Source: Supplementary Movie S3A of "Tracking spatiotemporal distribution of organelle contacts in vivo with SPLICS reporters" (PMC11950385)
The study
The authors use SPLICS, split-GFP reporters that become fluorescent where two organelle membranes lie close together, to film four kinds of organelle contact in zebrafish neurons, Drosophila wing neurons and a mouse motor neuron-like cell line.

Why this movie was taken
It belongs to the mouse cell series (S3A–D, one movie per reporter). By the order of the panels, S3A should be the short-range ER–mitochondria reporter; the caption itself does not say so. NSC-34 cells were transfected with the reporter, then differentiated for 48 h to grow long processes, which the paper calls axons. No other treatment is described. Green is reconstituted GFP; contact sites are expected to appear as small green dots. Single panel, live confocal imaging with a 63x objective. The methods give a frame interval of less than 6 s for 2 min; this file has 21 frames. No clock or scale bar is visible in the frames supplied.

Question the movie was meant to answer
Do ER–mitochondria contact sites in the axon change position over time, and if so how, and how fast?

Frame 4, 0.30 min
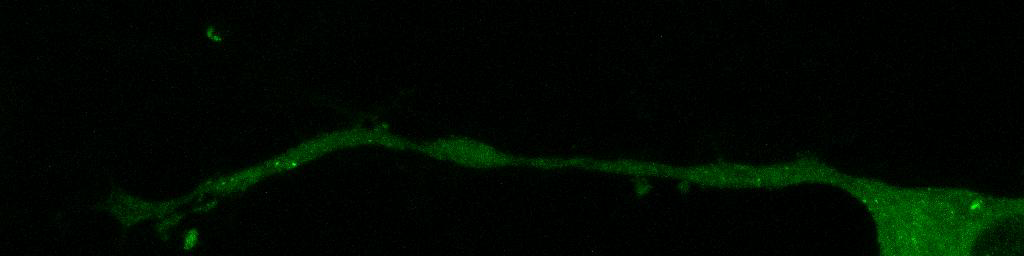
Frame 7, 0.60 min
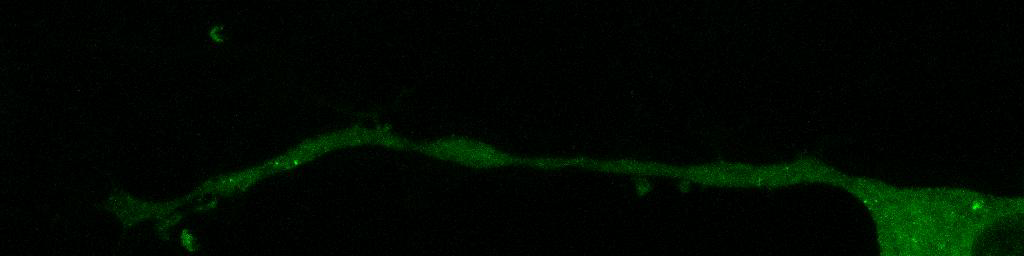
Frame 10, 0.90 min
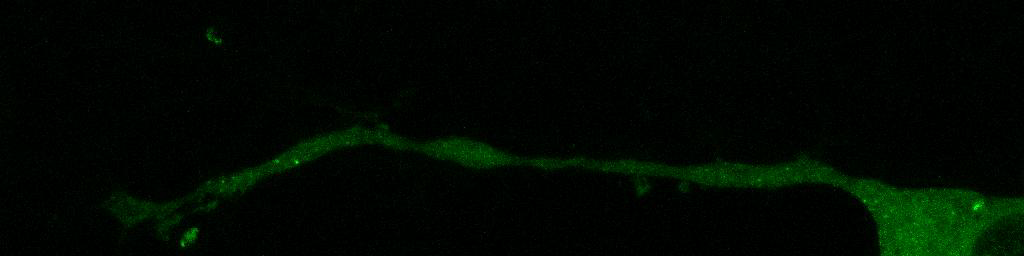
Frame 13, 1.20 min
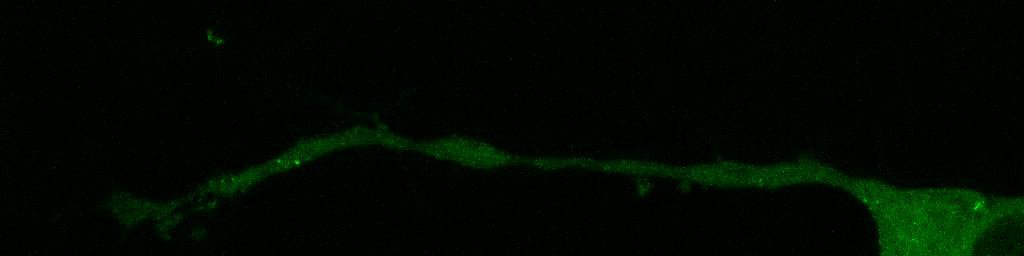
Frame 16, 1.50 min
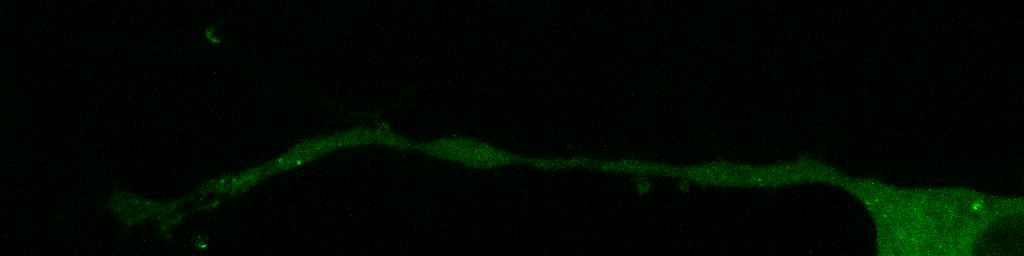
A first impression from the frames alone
Slow one-way run of a dim punctum, then a lasting pause. As tracked in the notes, the dim punctum advances about five dot widths from 0.30 to 1.00 min and then parks, while brighter contacts nearby stay confined. A motor-driven mitochondrion with its ER contact is one reading. Another deserves a test: if dots are near the diffraction limit, the whole run is about the length of one ordinary mitochondrion. The contact could have slid along a stationary mitochondrion on a moving ER tubule and stopped at its end. Slow progress followed by a stop fits both. Only the second would mean that the contact moves without its mitochondrion.

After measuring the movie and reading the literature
Faint contact dot runs tip-ward, then nearly stops
In one nerve-like mouse cell, one faint dot thought to mark where two organelles touch moved about 4 micrometres toward the tip of the process in some 40 seconds and then almost stopped, but a single-colour film cannot show what carried it.

The first reader reported a dim contact dot that runs slowly toward the tip along the inner side of the axon's bend and then parks. It is there, as one dot in one cell.

The dot is the brightest peak in its stretch of axon in 19 of 21 frames, and its path scores above all 60 time-shuffled versions. Between frames 4 and 11 it covers 27 pixels, about 4.2 um in 42 s, or 0.10 um/s. The axon outline barely moves. An independent linker, however, broke the track at a faint static peak half-way, which could mean two dots. I tested this: the static peak is equally dim before and after the passage, the moving dot keeps its brightness, and the stopping place is near background just before it arrives. One dot passing a fixed one is the better reading.

Two details need correcting. The dot does not quite park; it slows about six-fold and creeps another 0.9 um. And the movement is not one-way throughout: before frame 4 the likeliest same dot goes soma-ward and returns. The directedness alone is modest (p = 0.016, or 0.12 with the window free). The change of pace is the firmer feature.

What carries it is untested. One green channel cannot separate a mitochondrion moving with its contact from a contact sliding along a still mitochondrion. I looked for a dark gap travelling with the dot and found none, although a 20% gap would have shown. Static contacts show no gap either, so this decides little. The distance is longer than a typical axonal mitochondrion, which counts against sliding. In zebrafish, one mobile ER-mitochondria object is an elongated streak, as a whole organelle would look. I favour ordinary intermittent transport (about 45%), with a vesicle or autofluorescent particle as a serious rival (25%).

Repetition is thin. One similar run and stop was seen in S3C, with another reporter, by seeded tracking; an unseeded search did not recover it. No second NSC-34 movie uses this reporter.

The source paper, the nearest known work, already reports that these contacts move, at a mean of 0.178 um/s, and shows another tip-ward dot from this same cell. What remains new is only this unreported track and its slow-down. Co-transport of mitochondria with ER is known in other cells. A two-colour film with a mitochondrial marker would settle the carrier.

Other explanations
1. Contact slides along a stationary mitochondrion and stops at its end: about 12%. FOR: smooth path near one edge, sharp slow-down, no co-moving gap. AGAINST: 4.2 um plus 0.9 um of creep is long for one axonal mitochondrion (commonly 1-3 um, established knowledge), though possible in NSC-34; no static gap or line under the path (0.90-1.23 of shaft mean, like rows 4 px above); it starts by going the other way. Its deciding test (mitochondrial marker) cannot be run.
2. Not a contact: autofluorescent or reporter-bearing vesicle: about 25%. FOR: very bright green debris outside the cell and diffuse green through the process; dot is faint; no untransfected control in what I opened. AGAINST: Suppl. Fig. 4 legend says SPLICS puncta colocalise with MitoTracker in NSC-34 (image not available to me).
3. Random or confined motion that looks directed: about 12%. FOR: p = 0.12, and the back-and-forth in frames 1-4. AGAINST: seven steps in one direction, then a collapse in step size.
4. Two dots handing over near x 354: about 4%. FOR: the linker split. AGAINST: constant dim static peak and conserved mobile brightness.
5. Noise, drift or codec: about 2%.

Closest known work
PMC11950385 (source, opened) is the nearest: same movie; reports and plots ER-MT contact movement and speed. Left as new: only this one unreported track with a measured slow-down.
PMC11318672 (opened, passages): mitochondria hitchhike on moving ER tubules through REEP5-MFN1/2 in U2OS cells; same idea that contact and mitochondrion move together; differs in cell type and reporter.
PMC10830423 (opened, passages): VAPB exchanges within seconds at contacts that stay stable for longer; methods note contact sites may move or change orientation; no axonal transport.
PMC2922647 (Friedman 2010, ER sliding and ER-mitochondrial contacts on acetylated microtubules): nearest lead for the sliding reading by title; not readable.
PMC13751628 (not opened, abstract opening seen): C19orf12 at ER-mitochondria contacts and Miro1/Kif5b transport.

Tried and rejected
Noise chain: rejected. Drift: rejected. Repeated frames: none. Two-dot hand-off, raised by the linker split: tested and not favoured. Co-moving gap on trailing, leading and flanking sides: none; sensitive to 10% gaps for trailing and leading sides (about 2 null SDs) but without a real positive control. Static mitochondrion under the path: none seen. Unseeded linker across five movies: limited to 8 px steps per frame, so it misses the fast S1A streak and also missed the S3C run; its low counts are not evidence of absence. Seeded path tracking in S3D, and one of two seeds in S3C, jumped to neighbours; not used. Possible second run in this movie (x about 740 to 715, frames 11-16): faint, beside a dark void with changing edge; not recovered by the linker, not relied on.

